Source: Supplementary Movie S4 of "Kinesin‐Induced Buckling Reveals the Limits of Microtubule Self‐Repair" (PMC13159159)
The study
The authors use purified proteins, with no cells in this assay, to ask how motor activity and bending affect the microtubule lattice and whether free tubulin is built into it.

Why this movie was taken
It shows the gliding condition, the comparison for microtubules anchored at one end. Microtubules of calf brain tubulin, with stabilised seeds and caps but no biotin anchor, lie on glass coated with kinesin-1-GFP and move with ATP. Magenta is the original microtubule (the lattice is more weakly labelled than seed and caps); green is tubulin supplied later. Microtubules glided for 15 min at 37°C in 5 µM green tubulin, which was washed out before imaging with ATP and 2 µM unlabelled tubulin. Single confocal view, both colours merged; printed clock 0 to 27 s, about 0.6 s per frame; scale bar 2 µm. Printed labels read "Tip growth" (elongation at an end) and "Incorp" (the authors' mark for incorporation).

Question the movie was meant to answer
Where is green signal found on a gliding microtubule, how long are any stretches, and how do they behave as it moves?

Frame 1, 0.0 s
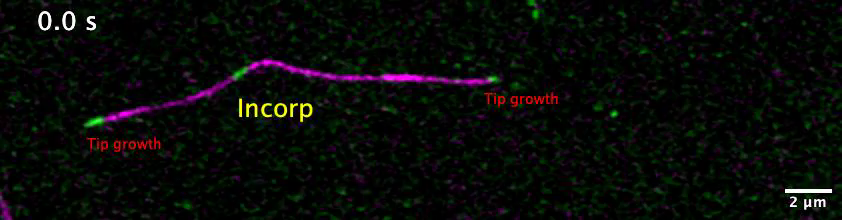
Kinesin-1 motors fixed to glass hold this microtubule and, using ATP, step toward its plus end, which normally pushes the filament along minus end first. The microtubule is a tube of tubulin dimers; stabilised seed and caps protect it from depolymerising, but the caps can still elongate. The experiment asks whether gliding, with its motor forces and bending, lets free tubulin enter the shaft as well. Labelled late tubulin was washed out before imaging, so its signal records the previous 15 minutes of assembly; the unlabelled tubulin now present cannot add to it.

At the start, the microtubule is about 18 µm long and bent near its middle, with a brighter original stretch in the other half that is probably the seed. Late tubulin extends both ends, roughly 0.8 µm at one and 0.4 µm at the other; the longer extension may mark the faster-growing plus end, but polarity is not shown. A third stretch, about 0.7 µm, lies within the shaft beside the bend, flanked by original lattice. That fits repair of a damaged site, though end-to-end joining of two microtubules or material on the glass could look similar. If the patch belongs to the lattice, it should travel with the filament. One frame cannot show gliding or that bending caused the patch.

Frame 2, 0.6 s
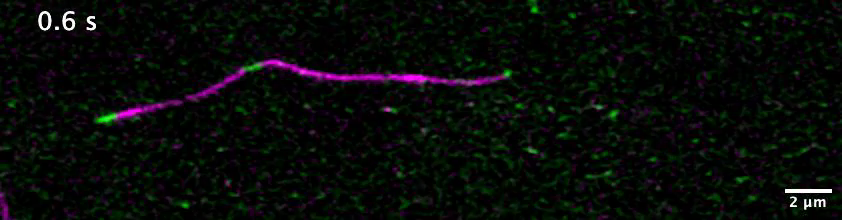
Kinesin-1 is now visibly driving the microtubule, which advances about 0.5 µm with its shorter late-tubulin extension in front. That is roughly 0.8 µm/s, typical of kinesin-1 with ample ATP. Because these motors walk toward the plus end and push the filament minus end first, the leading end is probably the minus end. The longer, trailing extension then marks the plus end, supporting the earlier guess.

The shaft patch travels about as far as both tips and the probable seed, keeping its length and its flanking original lattice. This weakens the idea of material stuck to the glass and fits tubulin held in the lattice, though end-to-end joining remains possible.

The bend moves only about 0.2 µm, so the patch closes on its crest. The lattice seems to be sliding through a curve probably set by motor attachments, rather than carrying a fixed kink. The leading tip also swings sideways, as a free end can before the next motor binds it.

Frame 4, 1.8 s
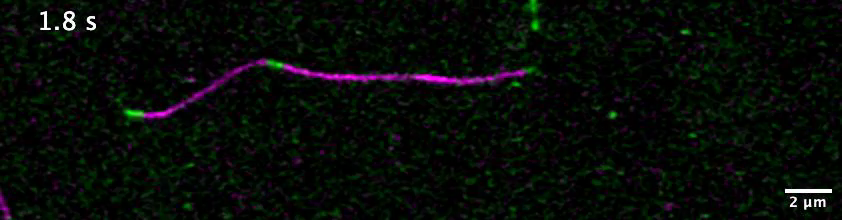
Kinesin-1 keeps pushing the microtubule smoothly, about 1.0–1.2 µm in 1.2 s, at a similar pace in both halves of the interval. The lattice now clearly slides through its bend: the late-tubulin patch lies behind the crest, then on it, then just past it, while the crest stays almost in place on the glass, even slipping slightly backward. This strengthens the view that motor attachments set the curve, so each stretch of shaft is bent and straightened in turn.

The patch passes the crest at about 0.7–0.8 µm long, without visibly splitting or detaching, as expected of tubulin held in the lattice. Its present place at a bend therefore says little about where it was incorporated.

Between 1.2 and 1.8 s the trailing end swings, making a new bend about 1.5 µm in. The late-tubulin extension and the brighter original segment beside it, probably a cap, swing together. Probably the tail lost its last motor and was free to fluctuate, though motor release is not visible.

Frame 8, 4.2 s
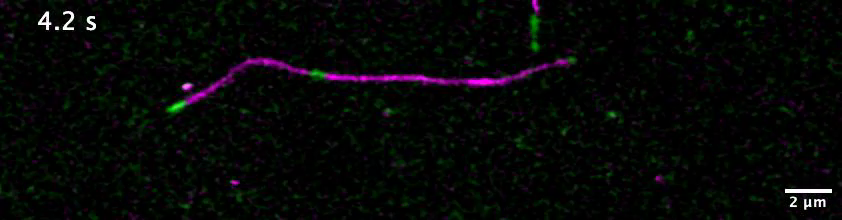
Kinesin-1 keeps driving the microtubule steadily, about 1.8–1.9 µm in 2.4 s (near 0.75 µm/s). The original bend still sits in almost the same place on the glass, while the late-tubulin patch is now about 2.5 µm past its crest, in straighter shaft. The patch is still roughly 0.7 µm long and flanked by original lattice, so one full pass through the curve caused no visible loss or lengthening.

The tail bend straightens by about 3.0 s and stays straight, which fits elastic bending of a loosely held tail rather than a permanent kink. At the front, the shaft follows the leading tip's track, probably because new motors bind it soon after it arrives.

A second microtubule advances haltingly toward this one, late-tubulin end first, with about 1.5 µm of that tubulin ahead of original lattice. If kinesin is pushing it minus end first, extension length is a poor guide to polarity; gliding direction remains the better evidence.

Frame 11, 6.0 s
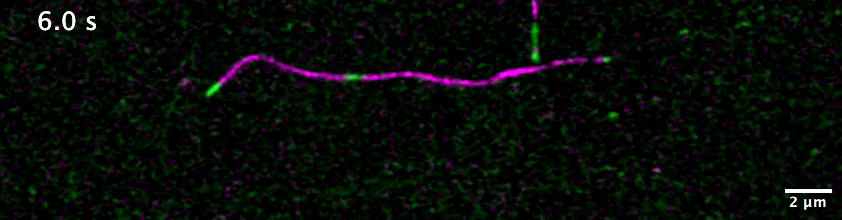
Kinesin-1 keeps the microtubule gliding, but its rear is now pushed forward slightly faster than its front. The tail advances about 1.8 µm in 1.8 s, against about 1.5 µm for the late-tubulin patch and leading tip. The extra shaft goes mainly into the standing bend, whose crest tightens and shifts about 0.2 µm outward and backward. A shallow wave also grows between the patch and the probable seed by 6.0 s. Probably motors behind push against a brief drag ahead, so unheld stretches buckle, although sideways fluctuation between motors could contribute.

The patch stays about 0.7 µm long and flanked by original lattice, now some 4 µm past the crest. A spot beside the tail stays put as the tail leaves it, showing how glass-bound material behaves and further supporting a patch held in the lattice.

The second microtubule creeps about 0.45 µm closer, then pauses just short of this shaft; contact is not resolved.

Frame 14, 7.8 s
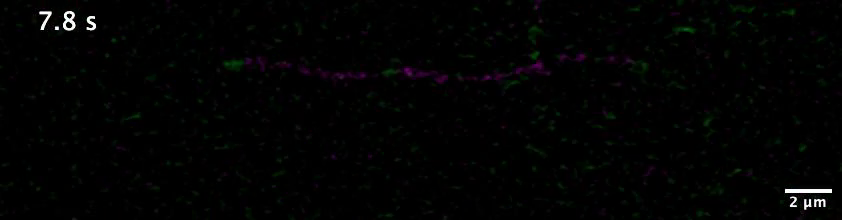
Kinesin-1 keeps pushing the microtubule forward while the standing bend opens behind the late-tubulin patch. The patch advances about 1.6 µm in 1.8 s (near 0.9 µm/s), with a slower middle step. Until 7.2 s the crest stays put as lattice slides through it; by 7.8 s the tail extension has swung nearly into line with the shaft. The last motors holding the rear to the curve probably let go, so the stiff lattice sprang straight, as an elastic bend should.

The shallow wave ahead of the patch persists in place while lattice slides through it, so motors probably hold this path too; brief buckling alone explains it less well. The patch, still about 0.7 µm long, is now entering that wave. The second microtubule stays stalled beside the passing shaft.

Both filaments and the background dim together at 7.8 s, which points to focus or illumination: the apparent gaps are not evidence of breakage or tubulin loss.

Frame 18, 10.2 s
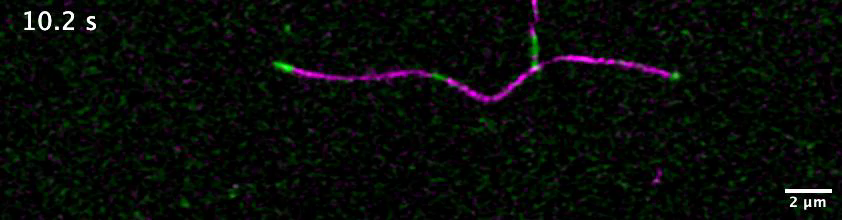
Kinesin-1 pushes the rear of the microtubule faster than its front moves away, so the shaft between them buckles. The tail and the late-tubulin patch advance about 2.1–2.2 µm in 2.4 s, the leading tip only about 1.5 µm. The surplus of about 0.6 µm goes into the trough of the wave ahead of the patch, which deepens from about 0.6 to 1.4 µm. The shoulder behind this trough and the crest ahead of it stay almost in place on the glass while lattice slides through both. Motors therefore probably hold the shaft on either side, and the stretch between them is poorly held and gives way under compression.

The second microtubule creeps forward until its late-tubulin end reaches the shaft just ahead of the trough at about 8.4–9.6 s, and overlaps it by 10.2 s. The wave began earlier, but most of its deepening coincides with this contact, so drag at the crossing may have slowed the front. The timing alone cannot show that, and the shaft still slides past.

The patch enters the flank of the bend still short, about 0.7–0.9 µm, and flanked by original lattice. As signal recovers, the shaft appears continuous, confirming that the gaps were not breaks.

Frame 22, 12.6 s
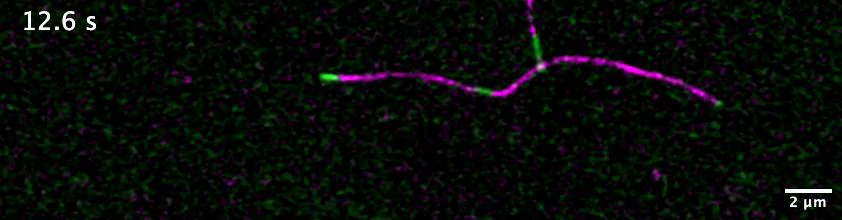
Kinesin-1 now moves the whole microtubule at a nearly matched pace, so the buckle stops growing and partly relaxes. The tail and late-tubulin patch advance about 2.0–2.1 µm in 2.4 s and the leading tip about 2.2 µm, curving off its earlier heading. The front has caught up, probably because drag eased or more motors bound it.

The trough is deepest at 10.8 s, about 1.5 µm, and is down to about 1.2 µm by 12.6 s. It keeps its place on the glass to within about 0.3 µm while lattice slides through. Motors could now hold the trough itself, but a stretch held on both sides with steady slack would also keep its shape.

The patch, still 0.7–0.8 µm long with original lattice on both sides, reaches the lowest part of this second curve without visible loss or splitting.

The second microtubule's end tilts about 0.2 µm in the gliding direction by 11.4 s, then stays as the shaft slides past. The shaft may push it, but the two are not firmly joined; the mixed signal there is overlap, not incorporation.

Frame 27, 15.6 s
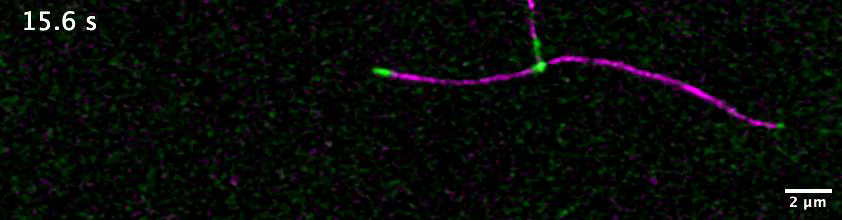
Kinesin-1 now moves the front of the microtubule slightly farther than its rear, drawing out the slack stored in the second bend. The leading tip advances about 2.8–2.9 µm in 3.0 s, the tail only about 2.3 µm. The bend opens gradually at first. Between 15.0 and 15.6 s, the tail swings about 0.3 µm sideways and the rear half relaxes into one shallow arc, much as at 7.8 s. Probably the last rear motors holding the curve let go and the elastic lattice straightened, helped by pull from motors ahead.

The late-tubulin patch leaves the bend by about 13.8 s, still short and flanked by original lattice, having passed a second curve intact. By 15.6 s it reaches the stationary end of the second microtubule. The stronger signal there is two labelled stretches overlapping, not new incorporation, so patch length cannot be judged now.

The leading tip veers onto a new heading after 14.4 s, probably because a fresh motor caught it while deflected.

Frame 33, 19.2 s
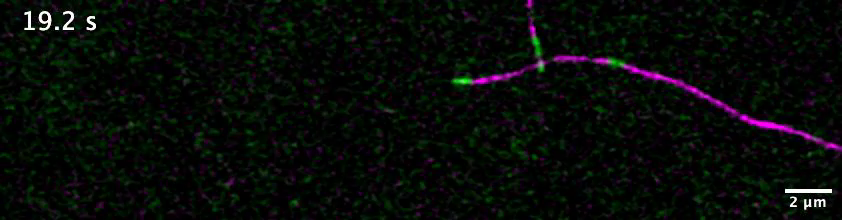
Kinesin-1 keeps the whole microtubule gliding at a matched pace, so no new slack builds up. Until 18.0 s, tail and leading tip each advance about 2.2–2.3 µm (roughly 0.9 µm/s). The tip then leaves the view, while tail and patch continue, covering 3.3–3.4 µm over the full interval.

The late-tubulin patch clears the second microtubule's end by about 16.8 s and emerges as a separate stretch, still about 0.8 µm long between original lattice. The second microtubule keeps its own late-tubulin end, nearly stationary and now reaching about 0.3 µm past the gliding shaft, so the two filaments cross. Nothing was visibly exchanged, and the pale spot at the crossing is overlap. This confirms that the patch was only masked at 15.6 s.

The patch then rounds a third, gentler arch that barely moves on the glass. The tail follows the shaft's track without swinging, probably because motors hold it closely. Farther ahead, the probable seed slides into the curve begun when the tip veered, showing that the front's new heading now steers the lattice behind it.

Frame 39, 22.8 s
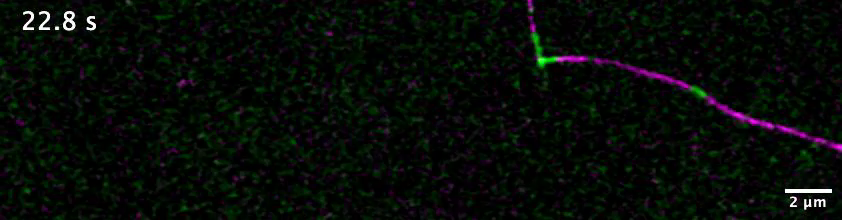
Kinesin-1 continues to carry the microtubule smoothly, slightly faster than before: tail and late-tubulin patch each advance about 3.7 µm in 3.6 s (just over 1 µm/s), in nearly even steps. Their spacing stays near 7 µm, so the patch does not creep along the shaft. It remains about 0.8 µm long with original lattice on both sides as it nears the next curve. A dim gap in the weakly labelled original lattice keeps its place on the glass, about 2 µm beyond the crossing, while lattice slides through it, so it is not a break. The next curve also stays nearly fixed while the probable seed slides through it and out of view, consistent with motors holding the path.

The tail straightens slightly by 19.8 s, then follows the shaft over the crossing. By 22.8 s its late-tubulin extension lies at the second microtubule's nearly stationary end, making a corner that could pass for a junction. The tail reached it without visible slowing, so overlap is likelier than joining; separation next would confirm this.

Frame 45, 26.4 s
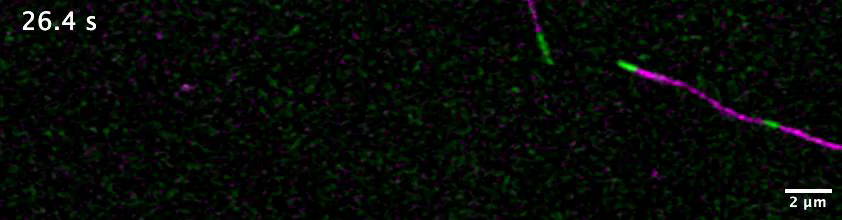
Kinesin-1 carries the microtubule's tail clear of the second filament, leaving a gap of nearly 3 µm. The apparent corner was therefore a crossing or brief contact, not a stable joint. By 24.0 s the two have separated without visible slowing, and tail and late-tubulin patch each travel about 3.4 µm in 3.6 s (near 0.95 µm/s). As the tail leaves, the second microtubule's end shifts about 0.4 µm the same way and then stays tilted. The tail probably dragged it briefly, although a free end could have swung by chance. Both late-tubulin extensions keep about their earlier lengths, so there was no visible exchange.

The patch slides through the next curve, which stays nearly fixed on the glass, and emerges about 0.7 µm long between original lattice. Across repeated bends it behaves as part of the shaft, fitting tubulin incorporated before imaging. The movie cannot show whether motor force or bending opened that site, nor fully exclude earlier end-to-end joining.

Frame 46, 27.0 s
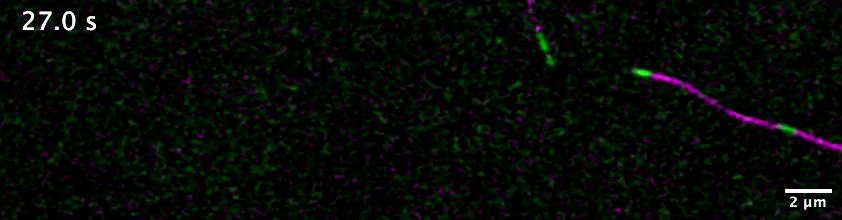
Kinesin-1 keeps the microtubule gliding to the end of the recording: tail and late-tubulin patch each advance about 0.7 µm in 0.6 s, and their spacing stays near 7 µm. The shaft slides along almost the same curved path on the glass, as expected if motors hold it there. The tail extension tilts slightly, but by too little to mean much. The second microtubule's end stays put.

Over 27 s, the clear late-tubulin signal lies at the ends and in one short shaft stretch. That stretch remains about 0.7–0.8 µm long between original lattice, travels with the filament and passes several bends intact. Within it, original signal falls to roughly a tenth of that in the flanking lattice, about as low as in the purely new tail extension. Tubulin or kinesin-GFP merely decorating an intact shaft would not do this, so new tubulin appears to make up most of the wall there. The trailing extension also remains about 0.8 µm, although any growth from the unlabelled tubulin would be invisible.

This fits stable incorporation during the earlier 15 minutes, or joining through a newly grown end. In a similar gliding study, micrometre-long repair sites also appeared, less often, in microtubules that did not glide (PMC7611741). One patch seen afterwards therefore cannot show when its site opened or whether gliding caused the damage.

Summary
Surface-bound kinesin-1 uses ATP to push the microtubule, probably minus end first, and motor attachments and drag set its curvature. The long arm of lattice trails the probable seed (about 12 µm, against 3 µm ahead), which fits a faster-growing plus end at the rear. From 0 to 27 s the tail travels about 24 µm, averaging near 0.9 µm/s. The lattice slides through bends that stay nearly fixed on the glass. When the rear outruns the front (4.2–6.0 s and 7.8–10.2 s), the slack deepens bends. In the second case about 0.6 µm of surplus shaft buckles between two held places, to a depth of about 1.4 µm, as the second microtubule's end meets the shaft. The shaft later straightens, with abrupt tail swings at 7.8 and 15.6 s that suggest motor release and elastic recoil. From 15.6 to 18.0 s, front and rear are nearly matched; the tip then leaves view.

One late-tubulin patch stays about 7 µm ahead of the tail throughout and passes several curves intact. It is masked where it crosses a second, nearly stalled microtubule at 15.6 s, then reappears. The tail passes that filament by 24.0 s without joining it. Because labelled tubulin was washed out, the movie shows the patch being carried, not formed.

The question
Late tubulin lies at both ends and in one clear shaft stretch. At 0.0 s the trailing extension is about 0.8 µm, the leading one about 0.4 µm and the shaft patch about 0.7 µm. All travel with the filament. The patch remains 0.7–0.8 µm long between original lattice, without lasting loss, splitting or drift (4.2, 10.2, 19.2 and 27.0 s); the leading end exits after 18.0 s. When frames are averaged along the moving filament, a much fainter stretch, about 1 µm long and roughly a tenth as bright as the patch, also appears about 2 µm behind the leading tip. It is present both before 7.8 s and after 10.2 s and may be partial incorporation, though bound kinesin-GFP could look similar.

The movie clearly answers location, length and behaviour for this one microtubule. It supports shaft incorporation only in part: joining through a grown end remains possible. Neither cause nor frequency can be judged without controls and more filaments; in a similar gliding study, repair sites also formed in microtubules that did not glide, and became more frequent with gliding (PMC7611741).

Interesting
1. Within the patch, original signal drops to roughly a tenth of that in the flanking lattice, as low as in the purely new tail extension. New tubulin therefore seems to replace nearly the whole wall, not just a few protofilaments. Extensive replacement or joining of grown ends could explain this. The patch has no pair of bright flanks like the cap at the tail, which argues against two capped ends joining. The lattice behind it is, however, about 0.7 times as bright as the lattice ahead, which joining of different microtubules could explain, although brightness also varies elsewhere along the shaft. Moderate confidence in the near-complete loss, because display contrast could hide a remainder; low confidence in the cause. Raw intensity profiles would help, and electron microscopy could count the protofilaments.

2. Bends persist on the glass while lattice passes through, so each shaft region bends repeatedly. This could spread mechanical stress along the shaft. I am confident of the sliding, not of damage. Varying motor density and mapping curvature against new incorporation, with a motor-free control, would test it.

3. The second microtubule advances haltingly with a roughly 1.5 µm extension leading, then nearly stalls with its end about 0.3 µm across the gliding shaft; its end tilts as the other tail leaves (22.8–23.4 s). Sparse or inactive motors, or contact drag, could explain this. The stall is clear, its cause uncertain. Imaging kinesin-GFP in a spectrally separate channel, with polarity-marked microtubules, could distinguish these.

